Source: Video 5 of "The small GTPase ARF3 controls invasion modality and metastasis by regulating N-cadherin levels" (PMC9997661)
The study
The authors deplete or overexpress ARF GTPases, which regulate membrane trafficking, and their partners in PC3 human metastatic prostate cancer cells, and film how the cells behave in 2D and 3D culture, including the class I ARFs, ARF1 and ARF3.

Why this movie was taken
It is a representative example from the 3D invasion assay. A PC3 monolayer on a thin Matrigel coat was wounded with a wound-making tool, overlaid with 25% growth factor-reduced Matrigel and imaged on an IncuCyte (phase contrast, one panel, no fluorescence shown). The cell-free wound runs horizontally, with monolayer above and below. The matching figure panel uses cells expressing mNeonGreen plus either scramble (control) or ARF1 shRNA; the caption does not say which is filmed. Frames are stated to be hourly for 56 h, but the file has about 96 frames, so the total duration is unsure. No clock or scale bar is visible.

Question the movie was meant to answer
How do cells at the edges of the wound move into the matrix-covered gap, and how are they arranged as they do so?

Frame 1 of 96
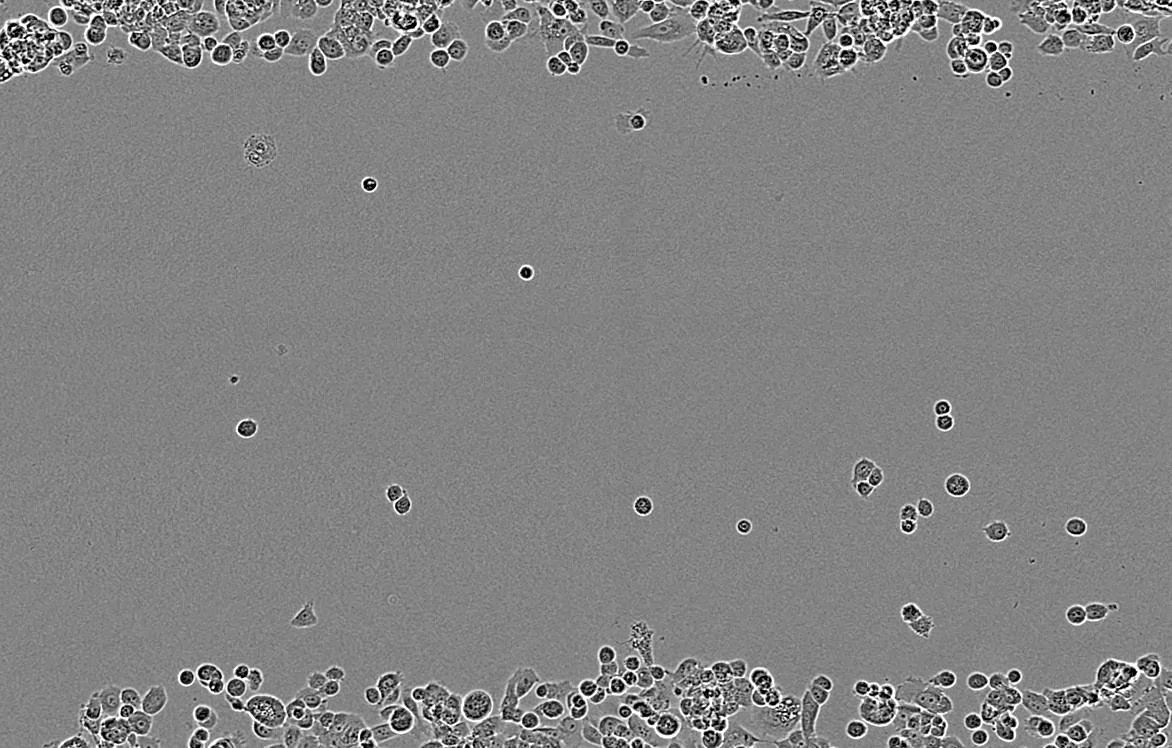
PC3 cells come from a human prostate cancer metastasis, and here two facing sheets of them border a wound on a thin Matrigel coat, with more Matrigel laid over the top. To cross, a cell must extend actin-driven protrusions, grip the matrix through integrins and squeeze through or degrade the laminin- and collagen IV-rich gel. Cells that keep their junctions can advance as chains or sheets behind leader cells; those that let go travel singly. In other work, class I ARF GTPases recruit coats and effectors that sort membrane cargo, including adhesion receptors, so losing one could shift that balance; whether this field is control or ARF1-depleted is not stated.

At the start, invasion has barely begun. Both margins are ragged and crowded with rounded, phase-bright-rimmed cells, probably still recovering from wounding and weakly attached, among a few spread or spindle-shaped ones. A patch at one margin already bears fine radiating processes, which could be early protrusions or retraction fibres left by cells that were torn away. The gap holds scattered single cells and clusters of two or three, mostly round. They were probably dislodged or left behind by the wounding, since no movement has yet been seen, and they could later be mistaken for invaders.

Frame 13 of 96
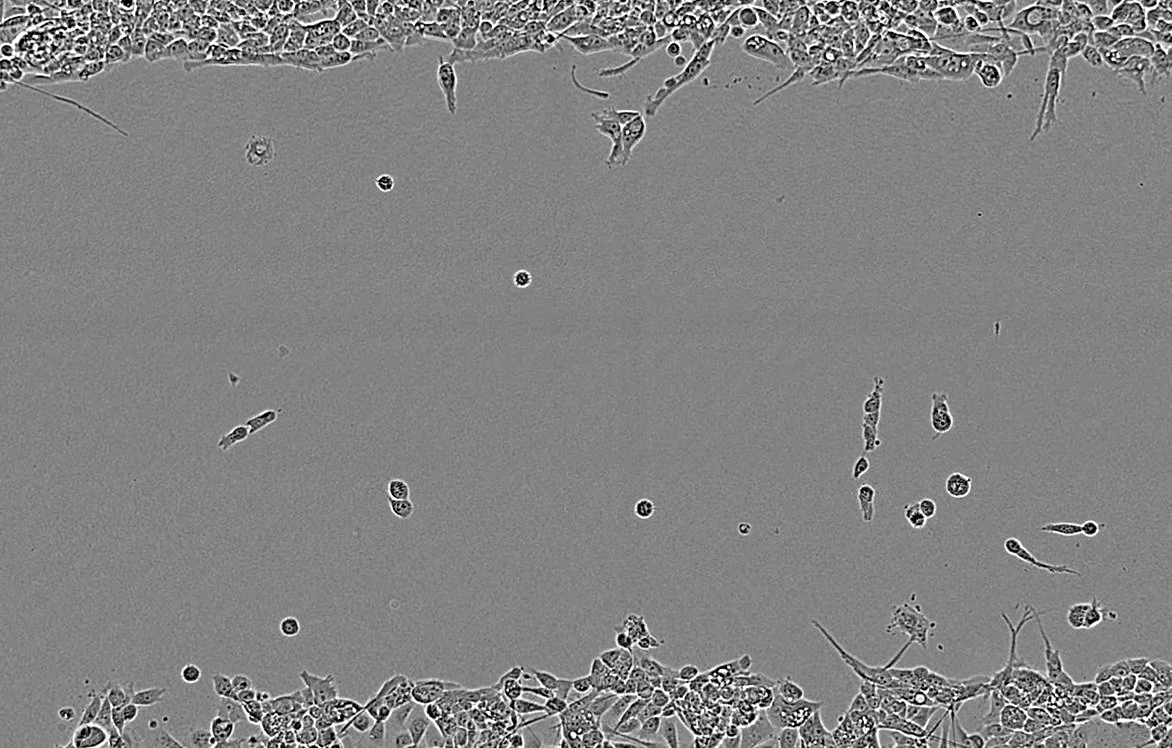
The margins are recovering from wounding and have begun to invade. Most rounded edge cells flatten and pack into a nearly continuous sheet, first at the upper margin and less completely at the lower. Protrusions follow mainly in the second half of the interval: spindle cells and long, tapering processes now point into the gap, probably as actin-driven extensions gain integrin grip on the matrix. Most leaders remain attached to cells behind them, but a few extend well ahead of the sheet. Near the upper margin, an elongated cell has reached toward a stray, so that forward group is partly of gap origin.

The strays are not uniformly passive. One cluster stretches into a file, then separates into smaller units, showing that these cells can align without staying joined. Another stray rounds up and becomes two end-to-end cells, probably by division. Several remain round and nearly stationary. A cell near the lower margin sheds a ring of dark fragments yet stays spread, and a process from the margin has reached it, so it is probably damaged or blebbing but not clearly dying.

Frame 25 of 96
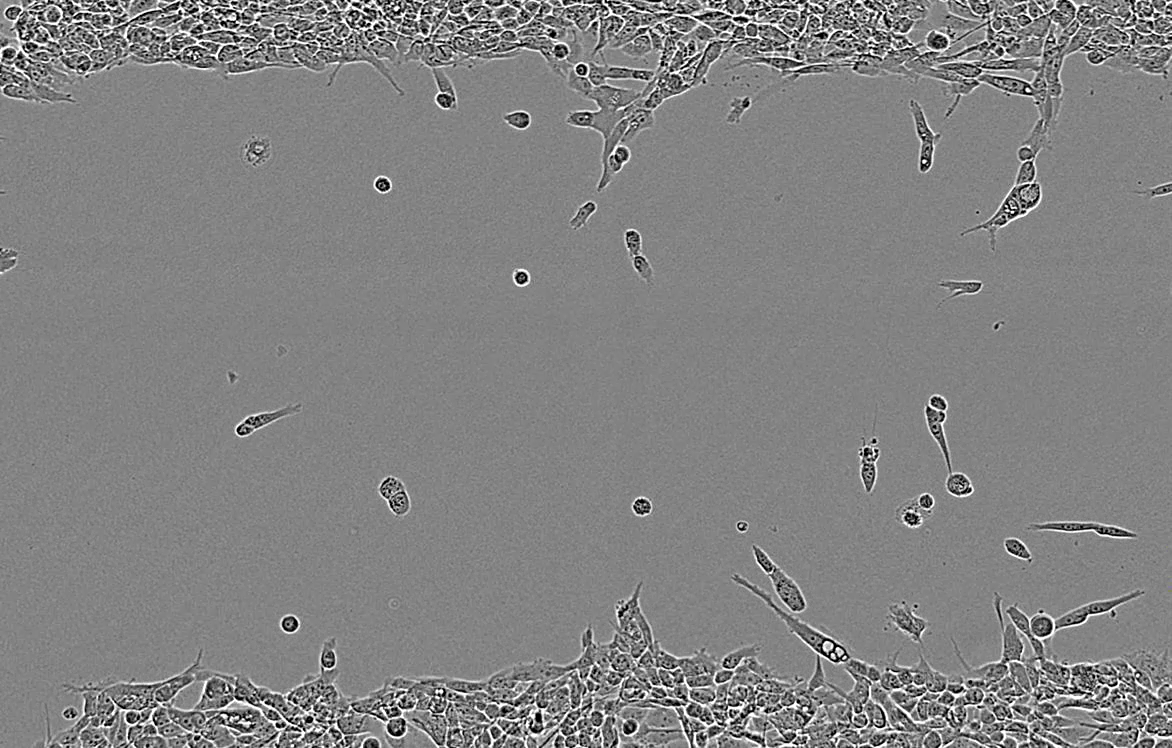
The invasion front now advances mainly as narrow multicellular strands, while the rest of each margin flattens and closes ranks with little forward movement. At the upper margin, two leader-headed strands lengthen as cells file in behind, probably held by cell-cell adhesions and using a path the leader has opened. Cohesion is incomplete: small units separate ahead of the central strand. At the lower margin a long protrusion first shortens, then the cell body moves forward; by the end, a two-cell unit has broken free and a vacuolated follower has aligned behind it. The margins therefore yield both attached strands and detached small groups.

One elongated pair near the upper margin is not an invader from it: this stray broke from the file in the gap and migrated toward the margin, fastest late on. Another stray briefly bridged neighbours by long processes, then lost one contact and shortened. Isolated round cells barely moved, so sharing the same matrix is not enough to make every cell motile.

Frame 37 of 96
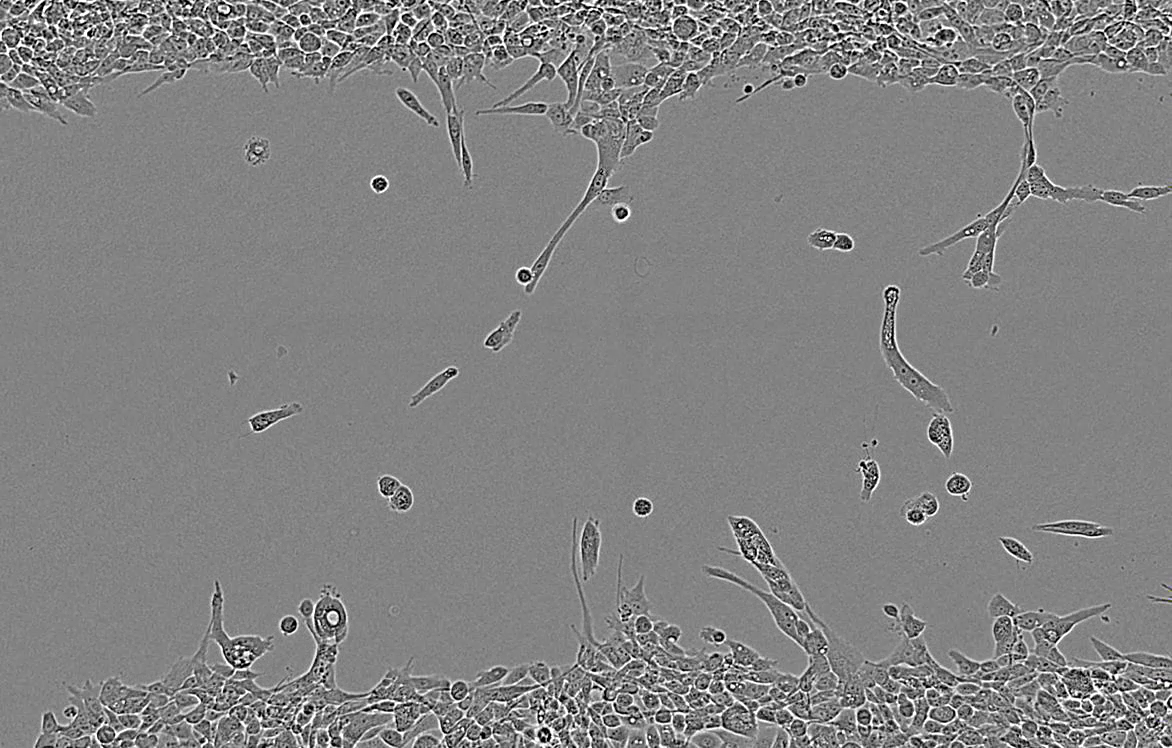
Strands are now the main route of invasion, but their junctions are repeatedly broken and remade. In other work, PC3 cells in Matrigel move better in N-cadherin-joined groups than singly, yet lack α-catenin, which strengthens those contacts (PMC3554680), so fragile files are expected. From the upper margin, the central strand lengthens greatly as detached small units run ahead in nearly the same line, past a stationary round stray that the attached strand then reaches. Followers are probably using a track loosened or cleared by those ahead. A cell from the earlier forward group rounds up by frame 30 and comes to rest beside this strand, so not every later round cell is an untouched stray.

The neighbouring strand first catches a small elongated cell ahead of it, then sheds its bulky, vacuolated front cell. That cell stretches into a long, worm-like unit and travels quickly to the strays. Another cell leaves the upper margin, catches up with its rear by frame 33 and stays behind, where two cells lie by frame 36. The strand also forks, joining elongated cells that approached from the side, so branching comes partly from contact as well as outgrowth.

At the lower margin, the two-cell unit noted earlier as free has been reconnected: cells fill in behind it and rebuild a continuous strand, so detachment can be temporary. The follower's large vacuoles shrink from view meanwhile. Most of each sheet advances little.

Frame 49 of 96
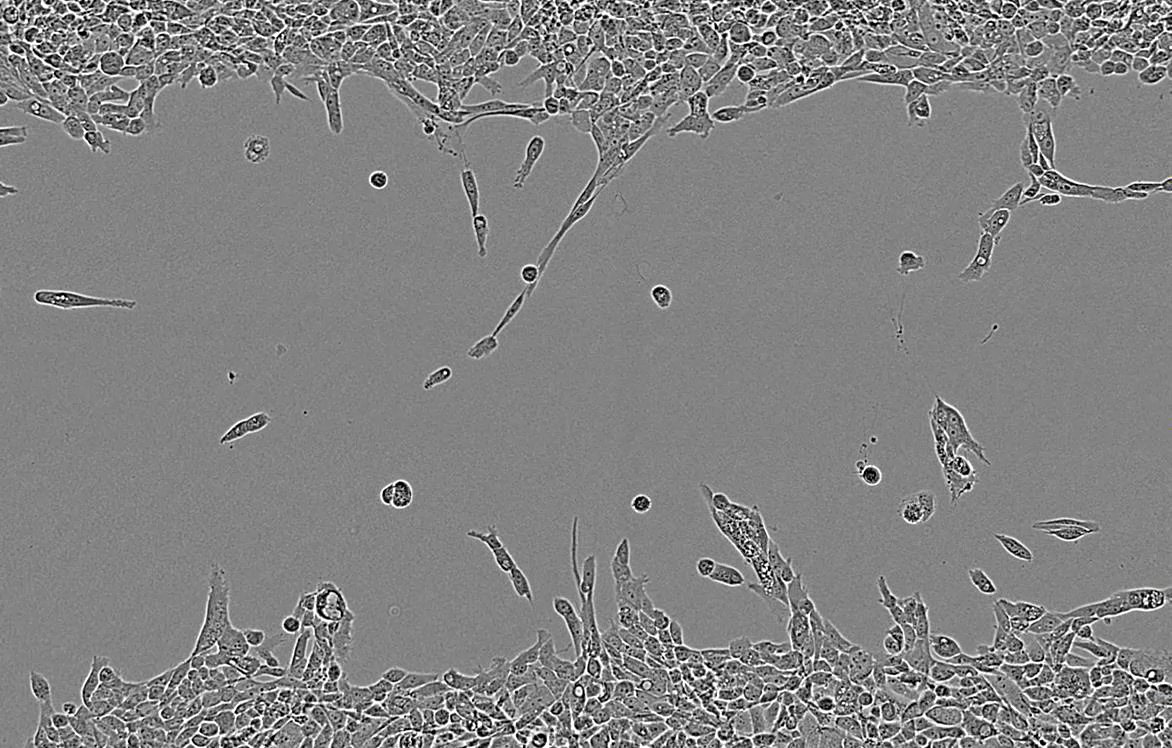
Invasion is now a cycle of advance, retreat and renewed advance. The central upper strand takes back the units ahead of it, withdraws past the round stray, then late in the interval extends again along nearly the same line and beyond it. That supports a reusable track in the matrix, with adhesion and rear contraction probably deciding each reversal. The opposite strand sends a small unit ahead, regains contact, then shortens and broadens, so cohesion here does not guarantee forward progress.

The worm-like unit thins at its rear until the tail gives way, leaving a fine trail, probably of retraction fibres. Its body shortens and gathers two neighbouring strays into a compact cluster, so groups also grow by capture. Meanwhile, a two-cell file separates from the upper margin, a single cell drops from another upper file near the fine trail, and another file now lies free near the lower margin.

Rounding is reversible. The cell that had rounded up beside the central strand after running ahead of it elongates and moves away late on, leaving a faint outline where it sat, while strays that have been round since wounding mostly stay put.

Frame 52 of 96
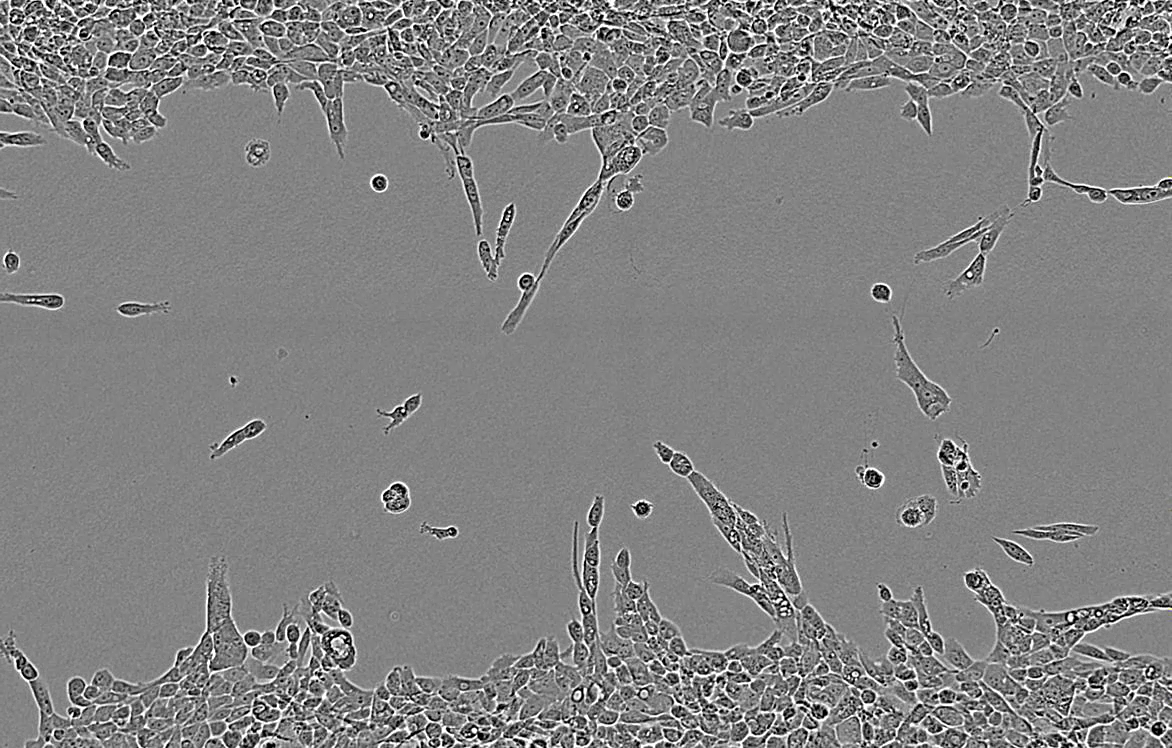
Partners are now being exchanged quickly, so "strand" and "single cell" are states that cells pass through. The central upper strand loses its front cell, which pairs with the small unit ahead while the attached part withdraws, then begins to extend again. The round cell that had left this strand's side turns back and travels to its flank, speeding up while staying compact, so some cells can migrate without elongating much. Probably they use weakly adhesive, contractile movement or follow cues from the strand.

The worm-like unit's capture of strays was temporary: a flattened part pulls away and heads back toward its old trail, leaving the rounded cells behind. Another free elongated unit, near the upper margin's far end, proves to be two cells that slide apart in opposite directions.

The lower margin gains most ground. One thick strand advances steadily and narrows to a file at its tip as a free pair joins its flank, while another outgrowth takes in a cell ahead of it.

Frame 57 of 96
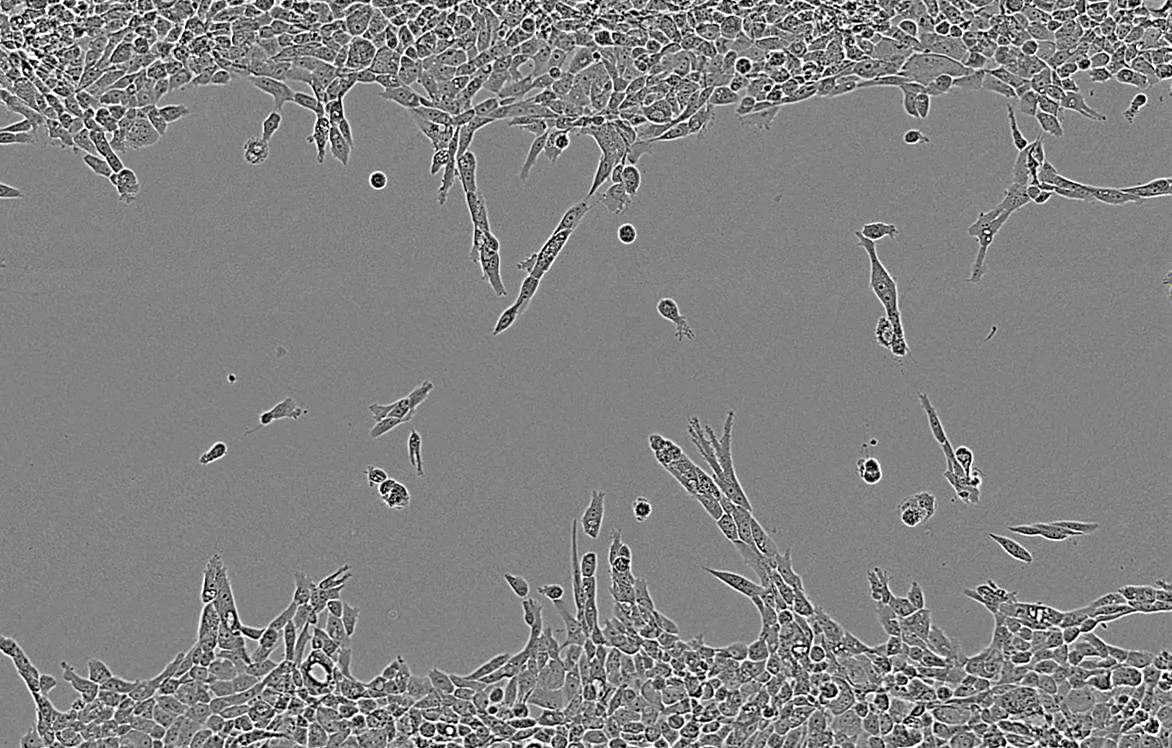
The front advances by both collective outgrowth and rapid single-cell traffic. Two cells shed at the tips of the paired upper strands run one behind the other to the pair that left the central strand earlier, and a cluster forms there by frame 55. The central strand also takes in the round stray that has sat beside its path since frame 1: at frame 54 this cell lies at the tip, and by frame 57 it has elongated, so contact can turn a long-passive cell into a leader. Other cells leave this strand's base and enter the gap, so late round or isolated cells cannot all be classed as strays.

At the lower margin, the thick strand's leading tip nearly stalls while cells along its flank thrust forward several finger-like processes, probably actin-rich probes of the matrix. Its neck thins almost to breaking late on, then cells fill it again: pulling at the front can outpace followers, but the link can be repaired.

Near its old trail, the worm-like unit meets a round cell shed earlier from the upper margin and briefly lines up with cells from its former cluster. That bridge snaps and both ends retract, while the round cell spreads and moves toward the upper margin.

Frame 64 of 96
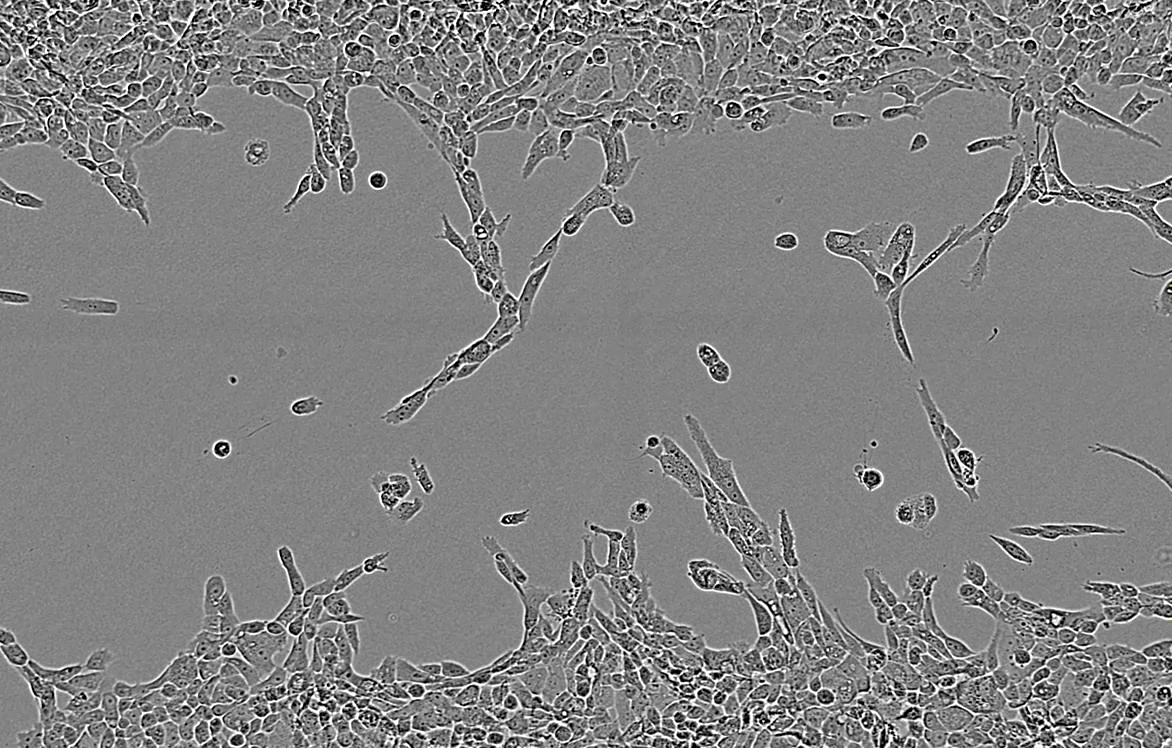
The invading strands are becoming a branching network by fusing with neighbours and recruiting cells ahead, as well as by outgrowth. The paired upper strands break near their bases, converge at the front and merge into a single trunk. The free rear of one stays behind until a new outgrowth from the margin reaches it and reconnects late on. The shared tip then appears to take in an elongated cell waiting ahead, which probably accounts for much of its sudden gain.

A cell leaving that outgrowth catches the cell migrating ahead of it; the resulting doublet could be mistaken for a division. Farther along, the worm-like unit lines up again with cells of its former stray cluster at frame 58, then withdraws, leaving probable retraction fibres, spreads and joins other cells. A cell leaving the cluster moves up to this group along the old line, and a thin process links the group to the branched strand.

At the lower margin, the thick strand's tip hardly advances: its probing fingers reduce to one broad projection, probably because only some adhesions hold.

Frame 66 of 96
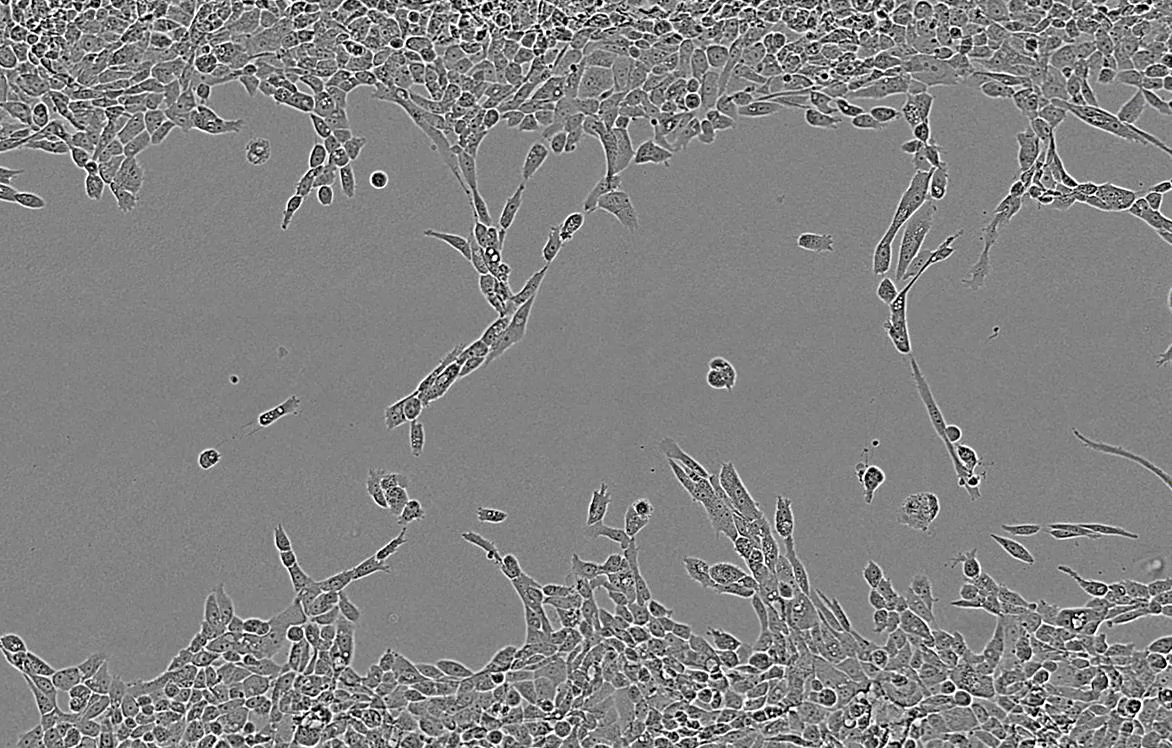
The network is rewiring its attachments to the upper margin faster than it gains ground. The group linked to the branched strand by a thin process loses that link as the connecting cell pulls back, while its spread cells turn toward a new outgrowth descending from the margin. By the end they line up with it as a nearly continuous file, so the group has exchanged one rear connection for another. Its front advances, then withdraws. The cell holding the stray cluster first shortens, then stretches back until the facing tips almost touch.

One of the merged upper strands again breaks near its base, and cells refill the gap by the next frame. The shared trunk's tip gains little, but a cell leaving the stray cluster moves up to meet it, so recruitment works from both sides.

At the lower margin, the thick strand's broad projection retracts and a neighbouring one becomes foremost, suggesting that its adhesions did not hold. Another outgrowth reaches a round stray.

